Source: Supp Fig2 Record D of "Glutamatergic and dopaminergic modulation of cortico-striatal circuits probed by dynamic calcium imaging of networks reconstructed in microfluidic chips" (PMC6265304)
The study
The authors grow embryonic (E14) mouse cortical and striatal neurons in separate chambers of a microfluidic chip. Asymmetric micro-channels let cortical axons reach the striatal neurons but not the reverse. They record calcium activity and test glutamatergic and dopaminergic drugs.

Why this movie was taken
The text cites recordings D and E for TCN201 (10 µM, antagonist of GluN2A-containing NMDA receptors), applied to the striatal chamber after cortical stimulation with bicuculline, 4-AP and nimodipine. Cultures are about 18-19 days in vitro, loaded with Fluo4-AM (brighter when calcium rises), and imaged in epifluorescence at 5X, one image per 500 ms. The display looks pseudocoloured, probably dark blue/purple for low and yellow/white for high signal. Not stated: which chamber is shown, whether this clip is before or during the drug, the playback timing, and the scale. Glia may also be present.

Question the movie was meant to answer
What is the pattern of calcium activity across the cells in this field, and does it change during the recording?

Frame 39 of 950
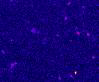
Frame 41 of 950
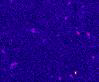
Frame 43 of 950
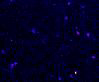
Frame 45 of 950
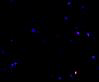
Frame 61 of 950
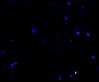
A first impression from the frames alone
Changes of network state line up with the field-wide light events. Seen: even brightenings occur at about frames 39-43, 63-68 and 499-502. The second runs straight into a shared burst (frame 69) and the switch from sparse to frequent bursting. The third ends with cells partly raised (503), as if a burst were hidden inside it, and is followed by broader transients. The first is followed only by quiet. Inference: these may be unintended marks of chip handling or perfusion. The cells could be responding to an added drug, to flow or pressure, or to light, and not to a spontaneous switch. With only three events, coincidence is possible.

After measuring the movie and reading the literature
Light flashes probably mark drug additions by hand
Three whole-field flashes in this calcium movie are most likely stray light let in while drugs were added; only one of the three runs into a shared burst of all 11 measured cells, and the companion 'after drug' movie proves to be the last 150 seconds of this 'before drug' movie.

What fails comes first. The switch from sparse to frequent bursting at the second flash is not statistically secure: 2 bursts in 31 s before, 28 in 159 s after, p=0.11, and a blind change-point scan picks frame 68 but no better than chance (p=0.71). Burst rate does not change significantly at the third flash (p=0.35). No addition log, sham or light-alone run exists for this chip, so cause is inferred.

What is seen: all three brightenings are real, even across the field and 2-4 s long, at about 20, 32 and 250 s. The brightest carries dark spots that repeat between frames, as transmitted room light would give (inference).

Only one of three is clearly tied to the cells. During the second, the striatal neurons fire together: 10 of 11 measured cells are raised at frame 65 and 11 of 11 at 69, in their usual pattern (r=0.90) at about three times later amplitude. The bursts that follow are the largest of the movie. The first flash has no shown burst. At the third, the raised cells at frame 503 depend on the reference: 9 of 11 against the frames just after, 0 of 11 against the frames before. Broadening is gradual (1.39, 1.53, 1.80, 1.96 s), without a per-cell step at the flash (p=0.27), though one population measure differs (p=0.005).

The useful result came from Recording E. Its traces align with Recording D from frame 650 to 950 in 11 of 11 cells (r 0.85-0.98); burst amplitudes agree only loosely, as different clipping may explain. E is the last 150 s of D, redisplayed. The supplement calls D 'before' and E 'after' TCN201. If E is after, D contains the addition.

The published protocol fits. Cocktail is put on cortex, recorded about 3 min, then drug on striatum; flashes two and three are 218 s apart. In Fig 3 the second analysis window opens about 75 s after striatal treatment; E opens 75 s after flash three. So flash three is probably TCN201 (85%) and flash two the cocktail (78%).

The biology is then ordinary. The paper reports that cocktail raises burst frequency while sham does not, and excludes early transients as possibly mechanical; the oversized first bursts may include such a part. Light as stimulus is unlikely, because brightness and response do not go together, but three events cannot exclude it. Flashes are absent in 0 of 5 other movies opened (none has one), weak evidence because clips may be trimmed.

What remains is practical: D should not serve as a pure 'before TCN201' control.

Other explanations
1. Light alone drives cells, about 4%: flash 3 (index 230) and flash 1 (26) show no clear burst while the dimmest (12) does. Three events only; a hidden burst at 499-501 is not excluded. Untested.
2. Mechanical or flow response contributing to the oversized bursts at 69-97, about 40%: Methods discard transients that 'may have reflected the mechanical effects of solution perfusion'. As sole cause of sustained bursting, under 10%, since the paper's sham cortical perfusion did not raise frequency. Untested on this chip.
3. Spontaneous burst coinciding with flash 2, about 12%: rate tests p=0.04-0.14 and change-point p=0.71 do not rule it out; the exceptional size of the bursts at 69-97 speaks against it.
4. TCN201 broadens bursts, about 6%: no step at flash 3 per cell.
5. Fluorescent or coloured solution in the field, about 10%: gone in 2-4 s, and texture suggests shadows, but not tested directly.
6. Display rescaling or splice, about 3%.

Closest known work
PMC6265304 (opened): nearest; same experiment, cocktail rate rise with sham control, perfusion transients acknowledged. Left over: only the flashes as time stamps and the D/E overlap, which are facts about the files, not biology.
PMC3885603 (opened, passages): 4-AP raises calcium baseline transiently then oscillation frequency in rat cortical cultures; plate wells, cortex only.
PMC10673841 (title/abstract only): single-neuron deformation evokes spreading calcium responses; indentation, not perfusion.
PMC3384000 (title/abstract only): TCN201 pharmacology; no network bursts.

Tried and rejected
Significance of the rate switch at flash 2: not reached. Rate and interval change at flash 3: not significant. Hidden burst in flash 1: rise does not fit the burst map. Hidden burst in flash 3: reference-dependent. Width step at 500: not supported per cell. Matching E to D by raw pixels failed through contrast; cell traces succeeded. B/C overlap: none. One ROI in a check had swapped coordinates (off-cell) and carries little weight. A check was a syntax error with no result. Searches for perfusion-evoked neuronal transients found no close match.

